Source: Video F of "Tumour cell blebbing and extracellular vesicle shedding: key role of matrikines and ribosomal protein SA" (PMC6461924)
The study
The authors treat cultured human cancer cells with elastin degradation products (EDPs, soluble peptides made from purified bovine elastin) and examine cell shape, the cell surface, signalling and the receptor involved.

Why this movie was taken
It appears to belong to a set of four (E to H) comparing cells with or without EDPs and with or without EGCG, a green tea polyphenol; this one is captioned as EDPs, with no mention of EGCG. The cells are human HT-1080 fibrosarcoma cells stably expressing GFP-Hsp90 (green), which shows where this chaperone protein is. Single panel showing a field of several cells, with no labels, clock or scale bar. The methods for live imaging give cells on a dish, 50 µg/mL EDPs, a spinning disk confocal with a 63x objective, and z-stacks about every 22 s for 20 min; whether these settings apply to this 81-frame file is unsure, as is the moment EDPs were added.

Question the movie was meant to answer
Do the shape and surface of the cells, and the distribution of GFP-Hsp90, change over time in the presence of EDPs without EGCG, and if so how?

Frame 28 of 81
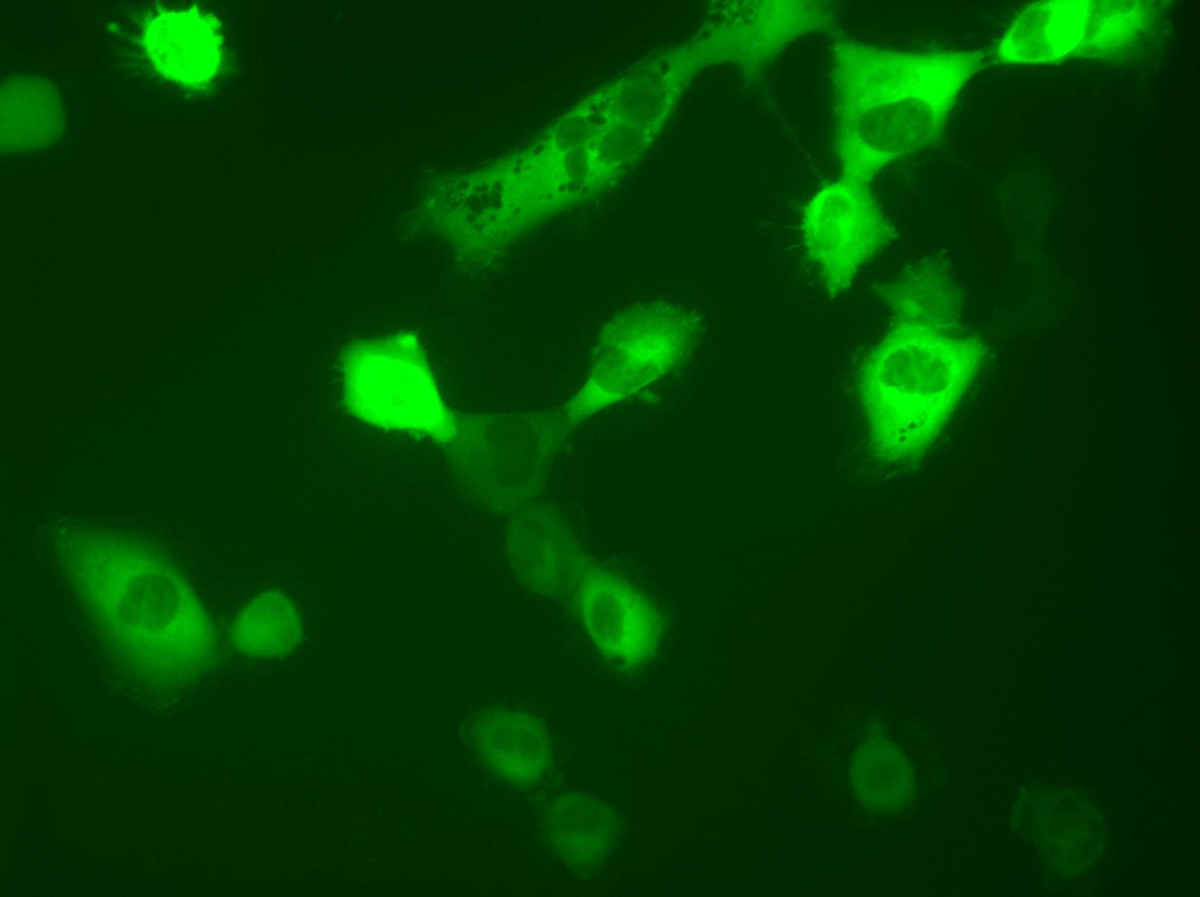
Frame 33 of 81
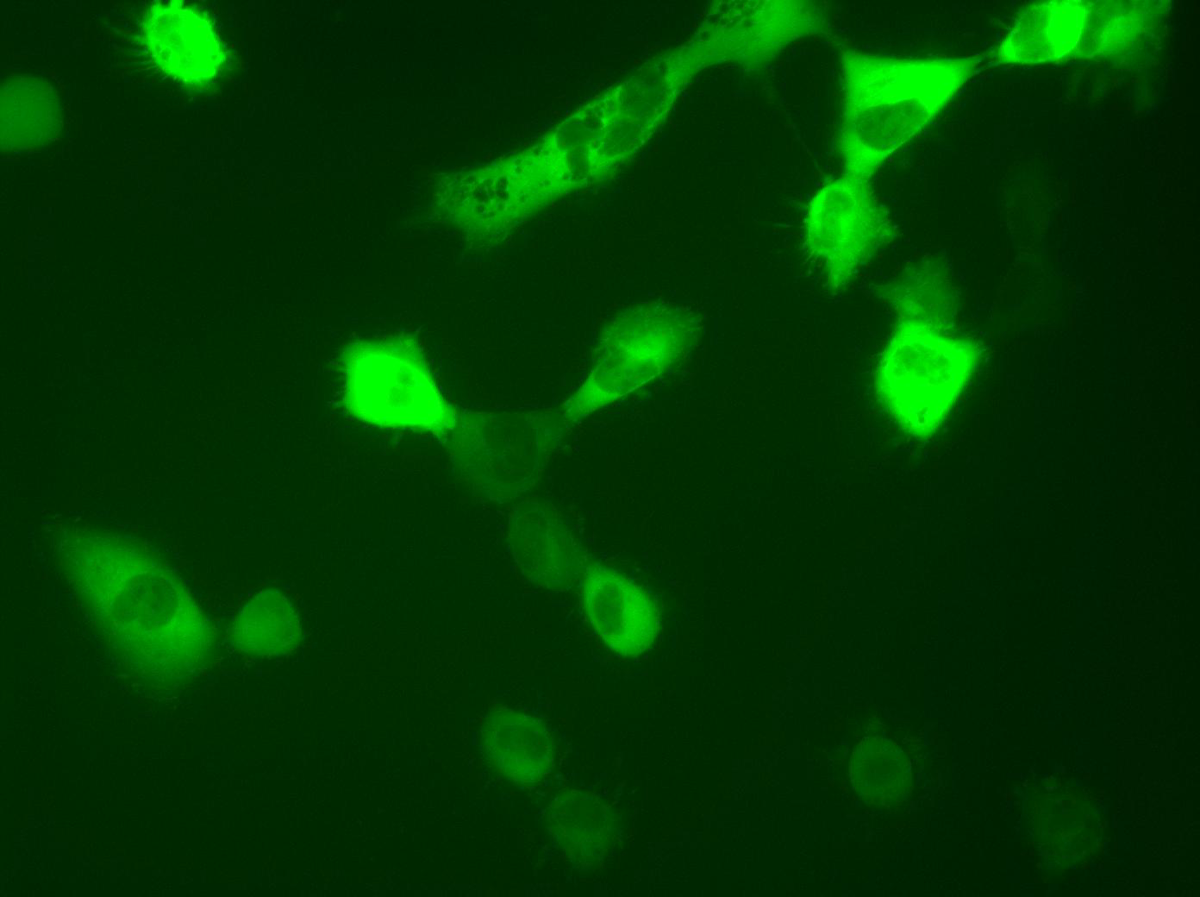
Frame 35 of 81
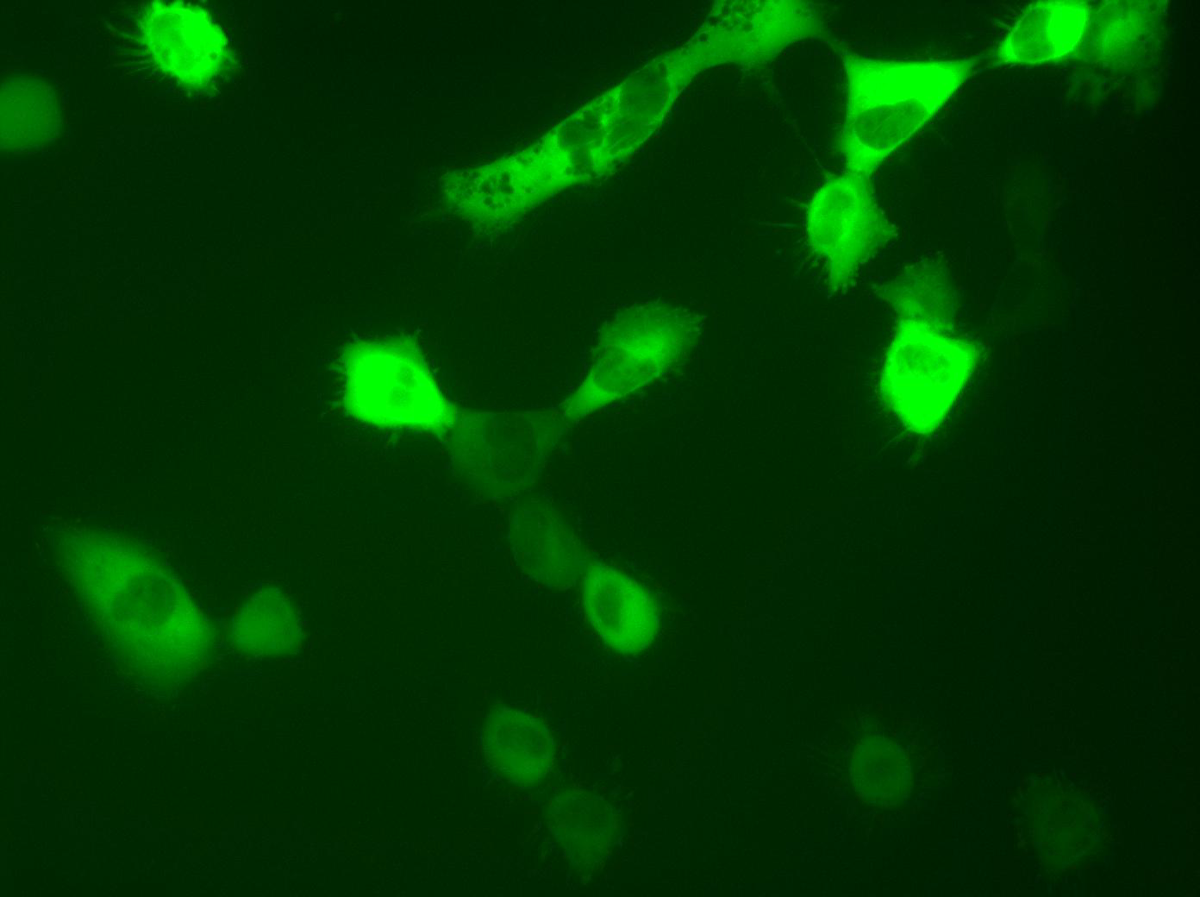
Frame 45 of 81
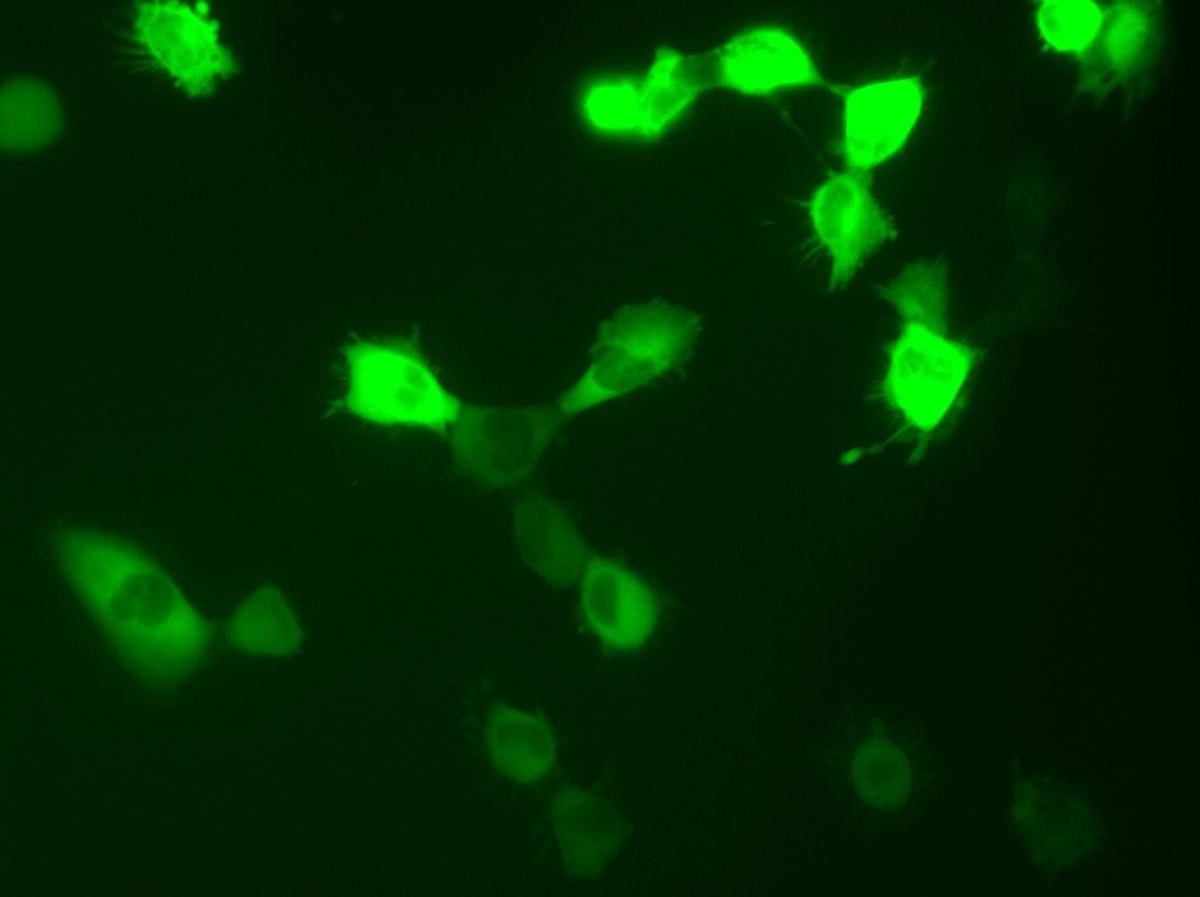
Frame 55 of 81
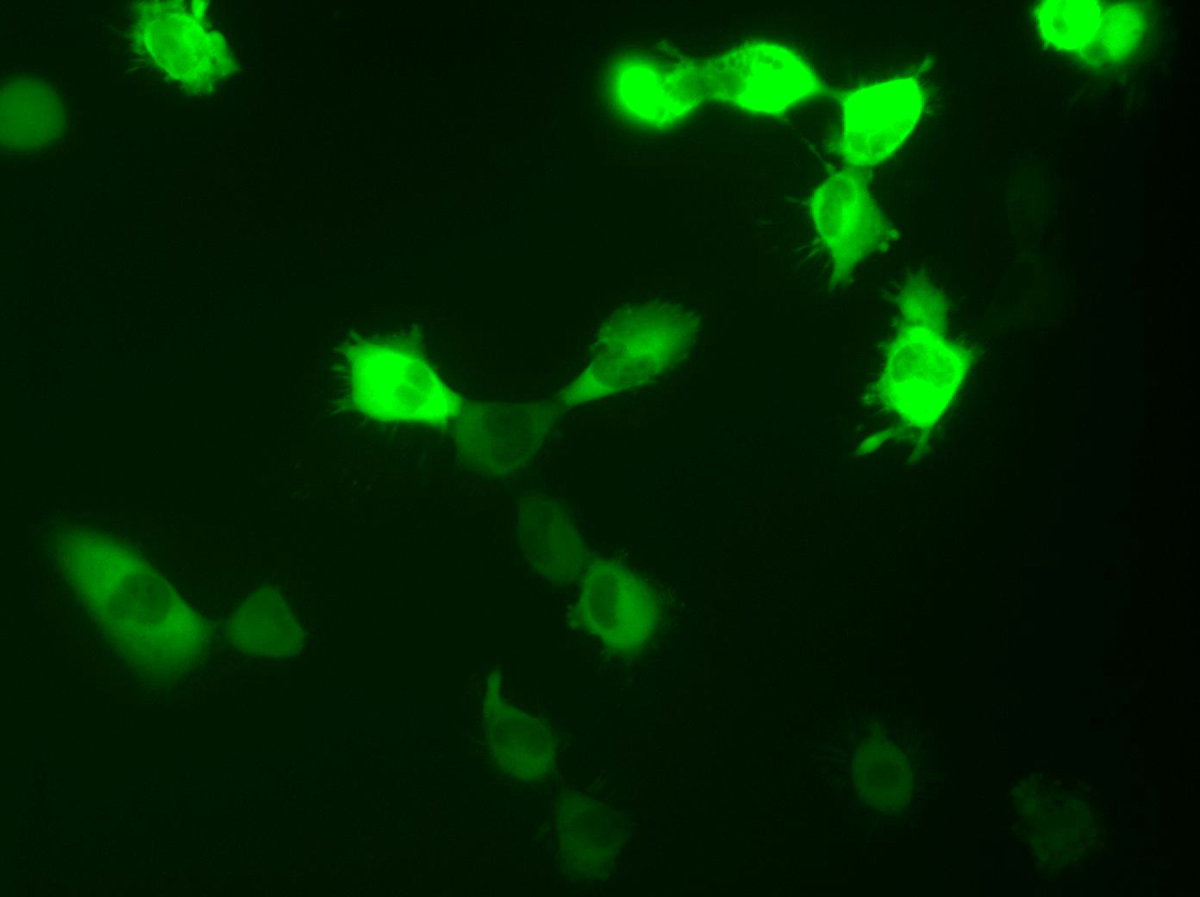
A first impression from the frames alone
Cells collapse in linked pairs, with opposed recoil when a contact is lost, as if contraction spreads through a tensed network. The frames show both partners retracting away from a lost contact at about 21-22, 38-40, 62-63 and 71-72, while other cells hold still. After 62-63 the bridging cell changes from a sagging triangle into a nearly straight span while the lower cell rounds the opposite way. Opposed recoil is good evidence of shared tension. Inference: one failure removes a neighbour's counter-pull and triggers the next, so the timing of single-cell collapse would depend on connectivity rather than on each cell's own response to peptide. Shared stress with chance timing is the main alternative.

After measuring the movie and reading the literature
Touching cells often spring apart under shared tension
In this movie, at five of seven lost contacts between shrinking tumour cells, both cells sprang back from each other within one or two frames; similar recoil occurs without the elastin peptides, and the movie does not show that one break sets off the next.

What is missing comes first. No contact was cut, no force measured and no myosin blocked here, so the cause of the motion is inferred. The one test of the relay idea that could be run came out against it.

The movie shows HT-1080 cells that begin spread and linked and end small and rounded. Of seven contact losses scored by eye, five show both cells retracting from each other within one or two frames: oval and elongated cells at 21-23, dim lower cell and the cell beneath at 24-26, polygonal and upper-right cells at 38-40, bridging and dim cells at 62-63, and the lowest pair at 71-73. A sixth contact parted slowly and the seventh was not measured. In two cases a thin strand is visible beforehand. Most other cells barely move in those frames, though not all. Drift and brightness jumps do not explain the five events.

The best explanation is shared tension released when a contact fails. It is not specific to the peptides: video G, without EDPs, has a clear paired recoil at 24-25. Untreated video E has a likely one at 54-55, although motion estimates rose across the field in that frame. Two-sided recoil is not universal: three of five separations measured in the other movies were one-sided. Covered area falls in all four movies, so the general retraction does not need EDPs. The control's first frame nearly duplicates its last, which hides its shrinkage.

The relay claim is not supported. Among ten events, linked ones are no closer in time than unlinked ones (p=0.83), and consecutive ones are not significantly more often linked (p=0.18). Three of the ten are free-edge collapses with no contact lost in that frame. The test is small and its events were picked by eye, so a weak effect remains possible. The single candidate is the cell beside the dim lower cell, collapsing at 25-27. Only two separate cells could be measured well; both shrank gradually, too few to decide.

S Fig 9 shows start and end stills of this experiment. The passages read describe retraction and blebbing, not paired recoil. Tension across a contact and retraction at separation are established in Drosophila blood cells (PMC4398973) and neural crest (PMC5988567). What remains is a further example in rounding fibrosarcoma cells.

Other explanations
1. Relay, one rupture triggering the next (about 10%). The one test run came out against it: in ten hand-scored events, 13 linked of 45 pairs are 5.4 frames further apart in time than unlinked pairs (p=0.83 for closer); 4 consecutive events linked versus 2.6 expected (p=0.18); waits not burstier than uniform (p=0.41). Power is low and events were chosen by eye. For: N collapses at 25-27 just as neighbour K loses O at 24-26, one candidate.
2. Collapse from a free edge without a contact lost in that frame: three of the ten events (N, G, C). C speeds up from frame 30, before E/S breaks. Real, coexisting process; it speaks against connection alone setting the timing.
3. Shared stress (medium, light, handling) with chance timing: about 70% as the cause of the general retraction. Foreground falls in all four movies (F 0.350 to 0.206, G 0.359 to 0.209, E 0.471 to 0.318, H 0.343 to 0.252; threshold measure). In G an apparently unlinked cell retracts at 23-26, overlapping the paired recoil. It does not explain opposed directions.
4. Focus, drift or display jump: below 2% for the five events; not excluded as a contribution in E 54-55, where field-wide flow also rose (90th percentile 1.0 to 5.5 px).
5. Active mutual repulsion, as in contact inhibition: about 10%; no collision or new outward protrusion was seen, but neither was scored systematically.

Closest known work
Nearest, opened in part: PMC4398973, Drosophila blood cells, where tension builds across a contact and both partners retract suddenly and synchronously at separation, with laser cutting as proof of tension. Same: paired recoil on separation. Differs: collision response of migrating cells in vivo; here rounding cancer cells, no cutting.
Opened in part: PMC5988567, neural crest pairs, tension builds across a thinning contact before separation, measured by traction. Differs in the same way.
Abstracts only: PMC5379206 (HGF scattering, contraction pulling neighbours apart) and PMC13370384 (contact rupture in stretched epithelium).
Left as new: only an example in HT-1080 cells during general rounding, with and without EDPs. One search for cascading collapse in cell networks found no match, weak evidence of absence.

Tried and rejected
Area traces for E, G and I failed, so kymographs and flow were used. The lower edge threshold failed for I/K. Loss maps also pick up debris (E 36-39) and exposure jumps. The idea that the E/S break triggered C's collapse was dropped because C was already retracting by frame 30-33. Not two-sided: E 44-46, spindle 2.2-2.9 px against 0.5 px or less along the contact axis; G dim process, -12.8 px against 0.7 for the large cell; H 48-49, (-2.0,-1.9) against (0.5,0.0). G's strand to the upper-right cell, about 13-15, was not measured by flow.

